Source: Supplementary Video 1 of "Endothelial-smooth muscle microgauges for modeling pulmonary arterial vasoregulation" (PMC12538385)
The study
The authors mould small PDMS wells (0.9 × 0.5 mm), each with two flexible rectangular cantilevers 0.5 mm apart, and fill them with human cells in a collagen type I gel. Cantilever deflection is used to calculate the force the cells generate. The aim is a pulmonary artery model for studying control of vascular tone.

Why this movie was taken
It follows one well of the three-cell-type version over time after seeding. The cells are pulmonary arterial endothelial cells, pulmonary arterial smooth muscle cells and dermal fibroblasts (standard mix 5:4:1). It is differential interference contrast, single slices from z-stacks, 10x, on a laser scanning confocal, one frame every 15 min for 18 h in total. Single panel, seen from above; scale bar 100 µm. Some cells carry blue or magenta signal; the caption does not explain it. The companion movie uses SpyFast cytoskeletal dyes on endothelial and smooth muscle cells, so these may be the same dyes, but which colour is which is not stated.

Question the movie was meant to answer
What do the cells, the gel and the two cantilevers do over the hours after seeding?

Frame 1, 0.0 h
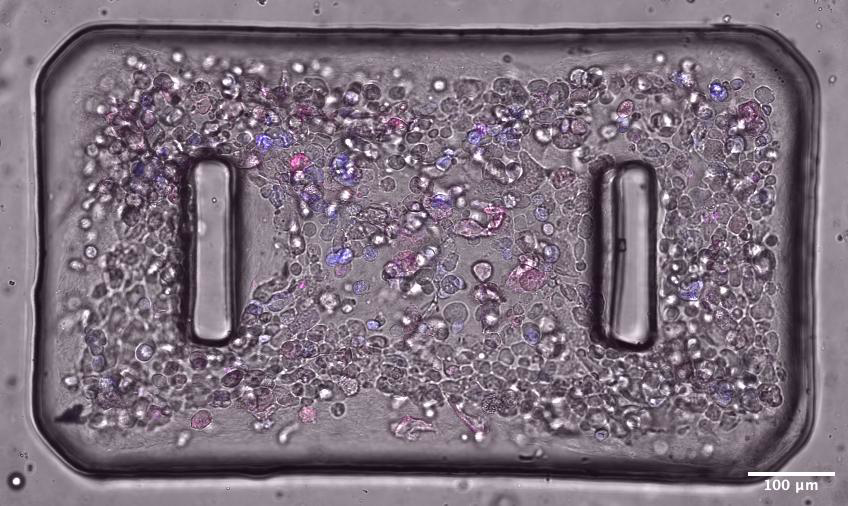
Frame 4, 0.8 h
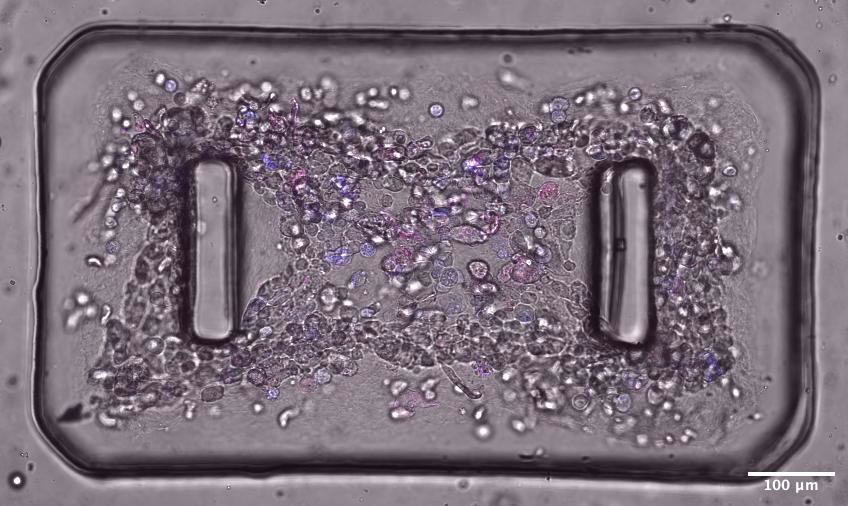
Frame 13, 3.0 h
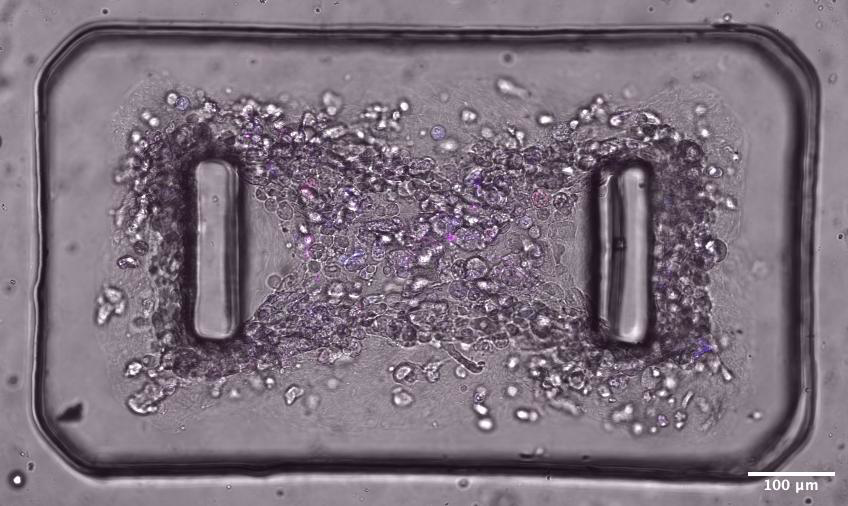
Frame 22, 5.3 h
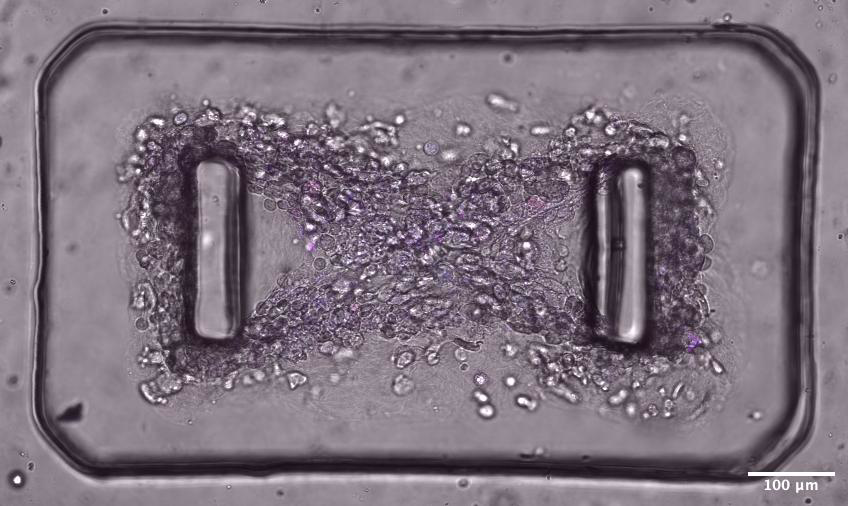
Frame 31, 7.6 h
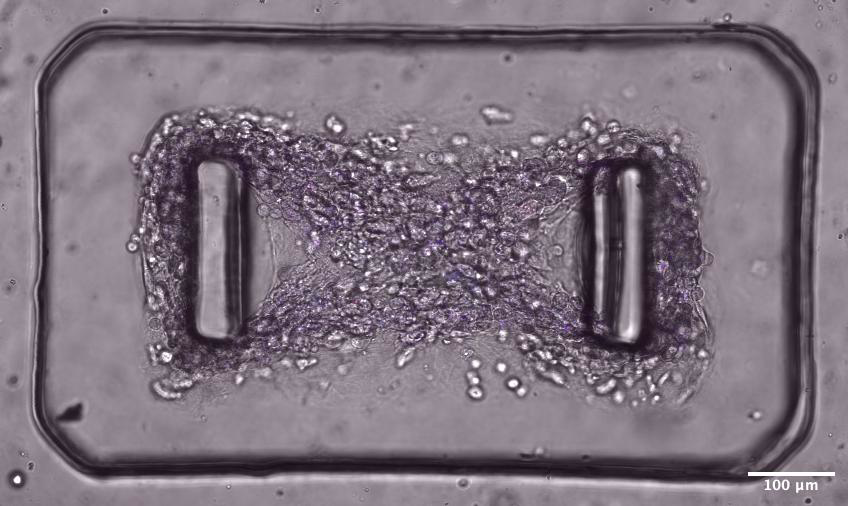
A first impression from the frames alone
Large retreat of the margin within the first hour, while most cells are still round. Seen: both ends retreat by about 35–45 µm by 0.8 h, much of it in the first 15 minutes, and a waist forms while most cells remain rounded and separately outlined. Established: collagen compaction usually goes with protrusion, spreading and actomyosin traction, which normally build over hours. Inference: much of this first step may not be traction by spread cells. It could be elastic recoil or syneresis of freshly set collagen, release from the wall, cell–cell adhesion acting like surface tension, or short protrusions hidden at 10x. If it is passive, early compaction should not be read as cell force.

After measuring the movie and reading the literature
Cell mass shrinks fastest right after filming starts
In one filmed well, a packed mix of human artery cells and fibroblasts drew away from the well walls fastest in the first 15 to 45 minutes, when the two force-sensing posts had hardly moved; what drives this first step was not tested.

No experiment here separates cell force from passive gel shrinkage: there is no inhibitor, fixed-cell or cell-free well, and none can be made from these files. What can be checked is whether the fast start is real, and it is.

In this one well all four margins move inward most in the first 15 minutes. By 45 minutes the right end has retreated 49 µm, the left 26 µm, and the waist 25-29 µm from each side. The reader's 35-45 µm at both ends fits neither exactly. Between 26% and 30% of all area loss falls in the first hour, depending on threshold. Block matching agrees, though the first interval is poorly matched. Static features move at most about 3 px. Video 2 slows in the same way at its front margin, less cleanly at its ends, and may be the same well.

The posts hardly respond. Registration gives at most 0.5 px of shift in the first hour, against 11-17 px at the end. The authors' plot gives a larger early share, about 1.4 of 12 µN. Either way early shrinkage runs ahead of post force, so area loss is a poor stand-in for force. It does not follow that the shrinkage is passive, because the ends beyond the posts are free to move without bending them.

Clues to the cause are mixed. A cell-poor collagen rim at the right end is carried inward with no measurable strain in two intervals, which fits towing by the cell mass. But the same flat plateau reaches into the cell-rich zone, at the left as well, and the shortening lies mainly near the post; the resolution is also marginal. In the stills, three of three wells of Fig. 1D retreat within an hour while three of three of Fig. 3A hardly do. That suggests collagen alone does not fix the rate, but it is not a simple density effect, since one retreating well looks sparse, and batches may differ. At one place the cells seem to part from the gel edge in the first interval, which would suit adhesion between cells. The highest rate at the first frame would also suit passive relaxation.

I lean to cell-driven compaction, at about 55%. The closest paper I opened shows fibroblasts moving collagen more in the first two hours than later, but it excluded the first hour of imaging. The source shows the 0 and 2 h frames and the force, not the area curve. What remains new is a sub-hour time course in one crowded well.

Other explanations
Passive recoil, syneresis or wall release of fresh gel: about 25% as main driver, more likely as part of the first 15 min. For: highest rate at frame 1; gel edge seen parting from the wall by frames 2-3; slow wall and dust shifts (left wall about 2 px by 1 h) hint at settling; outer gel and cells translate together. Against: little rim strain, within the limits above; well-to-well difference in the stills. Untested: cell-free gel.

Cell-cell adhesion or cortical tension in the packed layer: about 15% as main driver. For: touching polygonal cells; at the upper right, between frames 1 and 2, the cell margin withdraws about 40 px while a gel edge is seen near x 770-775 (1 place, by eye). Against: loose cells in the left gel move with the mass; a sparse well in Fig. 1D also retreats.

Focus, drift or stage artefact: under 5%; static features move 0-3 px, margins 11-42 px.

Pull on the left wall: rejected, because the shift persists after the gel has left.

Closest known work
Nearest, opened: PMC2764386. Fibroblasts in collagen start rounded; net collagen displacement is greater in the first 2 h than at 6-8 h; force rises over 6 h then plateaus; cell-free gels serve as force baseline. Same: early compaction before full spreading. Different: single cell type, no packed co-culture, first hour of imaging excluded for drift, force rises early. Left as new: sub-hour time course in one crowded three-cell well, with posts nearly still.
Opened in part: PMC7537788, rapid initial then slow microgel contraction, 2 h sampling, over about a day. PMC6422899, micropost tissues with 19% of prestress left after ROCK inhibition, mature tissue. PMC5001707, collagen microtissues over days. PMC6702460, 24 h endpoint.
Not opened: PMC6472805 (abstract opening), cell forces irreversibly remodel collagen within minutes.

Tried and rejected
Gel-rim edge by low texture threshold: locked on to the wall. Sphere tracking in Video 2: too few matches. Video 2 raw area: confounded by fading, replaced by a relative threshold. Post registration: not converted to force; it gives a smaller early share than the authors' plot, and the crops include changing shadows. Left-wall shift as traction: rejected; part of that trace also has a registration jump. 'Strain only where cells are', claimed in my first version: withdrawn, since the plateau includes part of the cell-rich zone. 'Dense wells retreat, sparse do not': withdrawn, since one sparse-looking well retreats. Stills were judged by eye.

